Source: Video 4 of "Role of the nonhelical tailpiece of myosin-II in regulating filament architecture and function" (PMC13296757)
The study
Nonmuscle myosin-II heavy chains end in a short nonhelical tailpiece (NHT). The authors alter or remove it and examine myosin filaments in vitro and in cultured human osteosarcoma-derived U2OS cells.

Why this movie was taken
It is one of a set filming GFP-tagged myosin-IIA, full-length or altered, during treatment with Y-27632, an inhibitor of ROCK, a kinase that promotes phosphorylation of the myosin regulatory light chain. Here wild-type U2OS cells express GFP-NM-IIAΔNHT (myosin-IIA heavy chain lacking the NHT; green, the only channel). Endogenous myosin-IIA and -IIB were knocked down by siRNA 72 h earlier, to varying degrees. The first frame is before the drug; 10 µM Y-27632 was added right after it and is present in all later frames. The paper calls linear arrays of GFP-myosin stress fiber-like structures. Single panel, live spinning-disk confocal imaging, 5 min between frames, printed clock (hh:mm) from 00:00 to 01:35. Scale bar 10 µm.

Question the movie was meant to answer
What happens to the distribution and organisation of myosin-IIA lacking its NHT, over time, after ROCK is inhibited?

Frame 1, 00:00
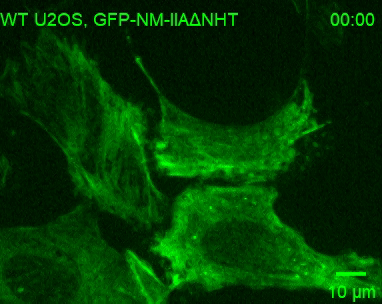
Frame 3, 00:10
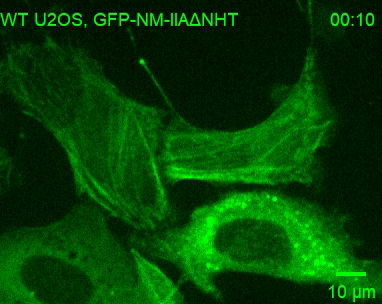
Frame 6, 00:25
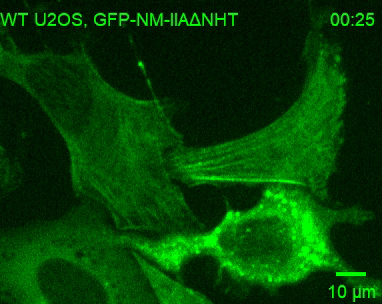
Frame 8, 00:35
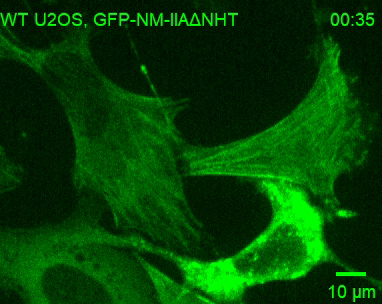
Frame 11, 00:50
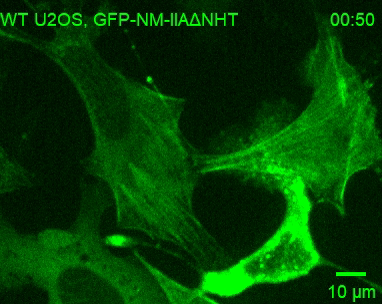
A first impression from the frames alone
Myosin puncta multiply around the nucleus within 5-10 minutes of drug. Seen: a few bright puncta at 00:00, more by 00:05, and many coarse perinuclear puncta by 00:10-00:15 as peripheral enrichment disappears. Known: losing the NHT is expected to favor assembly or slow disassembly. Inference: released tailless filaments may collapse into clusters when they lose actin tension, instead of becoming monomers. The puncta could also be vesicle-associated myosin, aggregates, or puncta brought into focus as the cell thickens. Only one clearly followed cell does this, so expression level may matter.

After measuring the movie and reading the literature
Tailless myosin clumps when its activating kinase is blocked
In one of four measured cells in this movie, bright clumps of tailless myosin stand out more strongly around the nucleus between 5 and 20 minutes after the drug; the source paper already shows this same cell, counts such cells, and identifies such clumps in other cells as packed myosin filaments.

Nonmuscle myosin-IIA without its nonhelical tailpiece builds oversized filaments that come apart slowly. The first reader saw bright dots multiply around one nucleus soon after ROCK was blocked and guessed that released filaments collapse into clusters.

The weak part comes first. A rise in number from before the drug is not established. Relative to local brightness, spots in the lower-right cell number 23, 12, 18, 20 and 19 over frames 1–5, and round bright regions stay near 16. The first frame is a poor baseline, because all four movies brighten at the next frame, when medium was exchanged. What holds is later and narrower. From 5 to 20 minutes the dots gain contrast and cover more area (265 to 508 pixels), and by eye small dots give way to coarse blobs as the edge enrichment fades. This is 1 of 4 cells measured in the movie.

Across movies, 2 of 7 tailless cells gain spots between frames 2 and 7, and 0 of 5 full-length cells do. The direction fits, but the difference is not significant (exact p = 0.32). A third tailless cell is visibly punctate without a trend, four show no gain, and one full-length cell has a few coarse blobs by 80 minutes. Expression level is an uncertain modifier: a brighter neighbour in the first frame gains no puncta.

The case that these are clumps of filaments therefore rests on the paper. Figure 9A shows this very cell with an arrow on its aggregates. Figure 9C counts aggregates in roughly half of tailless cells at 30 minutes against under a tenth of full-length cells (p = 0.0004), with over 130 cells each. Correlative electron microscopy shows densely packed, gold-labelled filaments in another, fixed cell, which makes vesicles an unlikely account. The text says aggregates appear particularly during drug-induced disassembly and likens them to inclusions in patient neutrophils. Its knockout-cell example in Figure S3B looks mostly diffuse, in keeping with the smaller fraction in Figure 8C.

Clustering in place of full dispersal is thus supported by the paper. Whether clumps form from old filaments or new assembly is open, and the suggested role of lost actin tension is untested. Focus and cell thickening cannot be excluded without z-stacks.

The nearest other paper opened, on D1424H myosin-IIA, reports aggregates without a ROCK inhibitor. What remains new is a 5–20 minute course in one cell, so I score this as already in the source paper.

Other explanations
1. Medium exchange, projection, focus or display change: real in 4 of 4 movies at frame 1→2. It cannot explain 5–20 min growth, but a z-stack test cannot be run. About 0.4 that it accounts for most of the apparent rise in NUMBER from 00:00; about 0.1 for the later coarsening.
2. Cell rounding bringing pre-existing puncta into section or overlap: a few exist at 00:00 and the cell contracts. Cannot be run without z-stacks. The 5 full-length cells, several of which change shape, do not gain spots in frames 2→7. About 0.25 as contributor.
3. Vesicle-, lysosome- or autophagosome-associated myosin: no marker, so untested here; EM of aggregates shows packed filaments. About 0.05.
4. Expression level: mixed evidence. From frame 2 this cell is the brightest of the 4 dNHT cells in the movie (106 vs 94, 69, 57), but in frame 1 the upper cell is brighter inside (92 vs 77) and gains no puncta. In V2 the dim cell (40–66) shows no gain and the two brighter ones (91–127) are punctate. Full-length cells at 95–160 stay smooth in frames 3–7. About 0.35 as modifier, <0.05 as sole cause.
5. Also seen with full-length myosin: the V1 upper-right full-length cell has a few coarse blobs at its right edge at 01:20, so late clumps are not exclusive to dNHT; the paper also counts a few percent of full-length cells with aggregates.

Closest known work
PMC13296757 (source, opened): nearest; same cell and same finding, counted over 152 cells with EM of aggregates; differs only in using 0/30/80 min. What is left as new is only the 5–20 min course in one cell, weakened by the first-frame step.
PMC2633265 (opened): D1424H myosin-IIA in COS-7 and HeLa forms rod-like cytoplasmic aggregates like patient leukocyte inclusions, WT diffuse (COS-7); different mutation, fixed cells, no ROCK inhibitor.
PMC8355614 (opening only): patient frameshift in the NHT, R1933Efs*15.
PMC7415145 (abstract only): Y-27632 accelerates NM2 diffusion in fibres; aggregates not mentioned in the abstract.

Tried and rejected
First spot counter was dominated by noise and texture and cut off the cell's top; counts flat; dropped. Whole-field counts mix fibres with puncta and show no rise in the main movie. Multi-scale version still marked cell edges; interior-only mask used afterwards. Round-region measure gave flat numbers with a transient area rise. Best-scale test found no widening.
Corrected from my earlier draft: the punctate cell is not the brightest at frame 1, and absence in full-length cells is now counted (0 of 5) rather than shown by two examples.
Detector check: rises in the visibly punctate V2 left cell (6→38, frames 1→17; its segmented area also grows, density 2.50→4.51 per 1000 px) and falls in smooth full-length cells; but it does not register a trend in the visibly punctate V2 middle cell.
Cannot be run: z-stacks, markers, 1-min tracking, washout, expression matching in the same field.

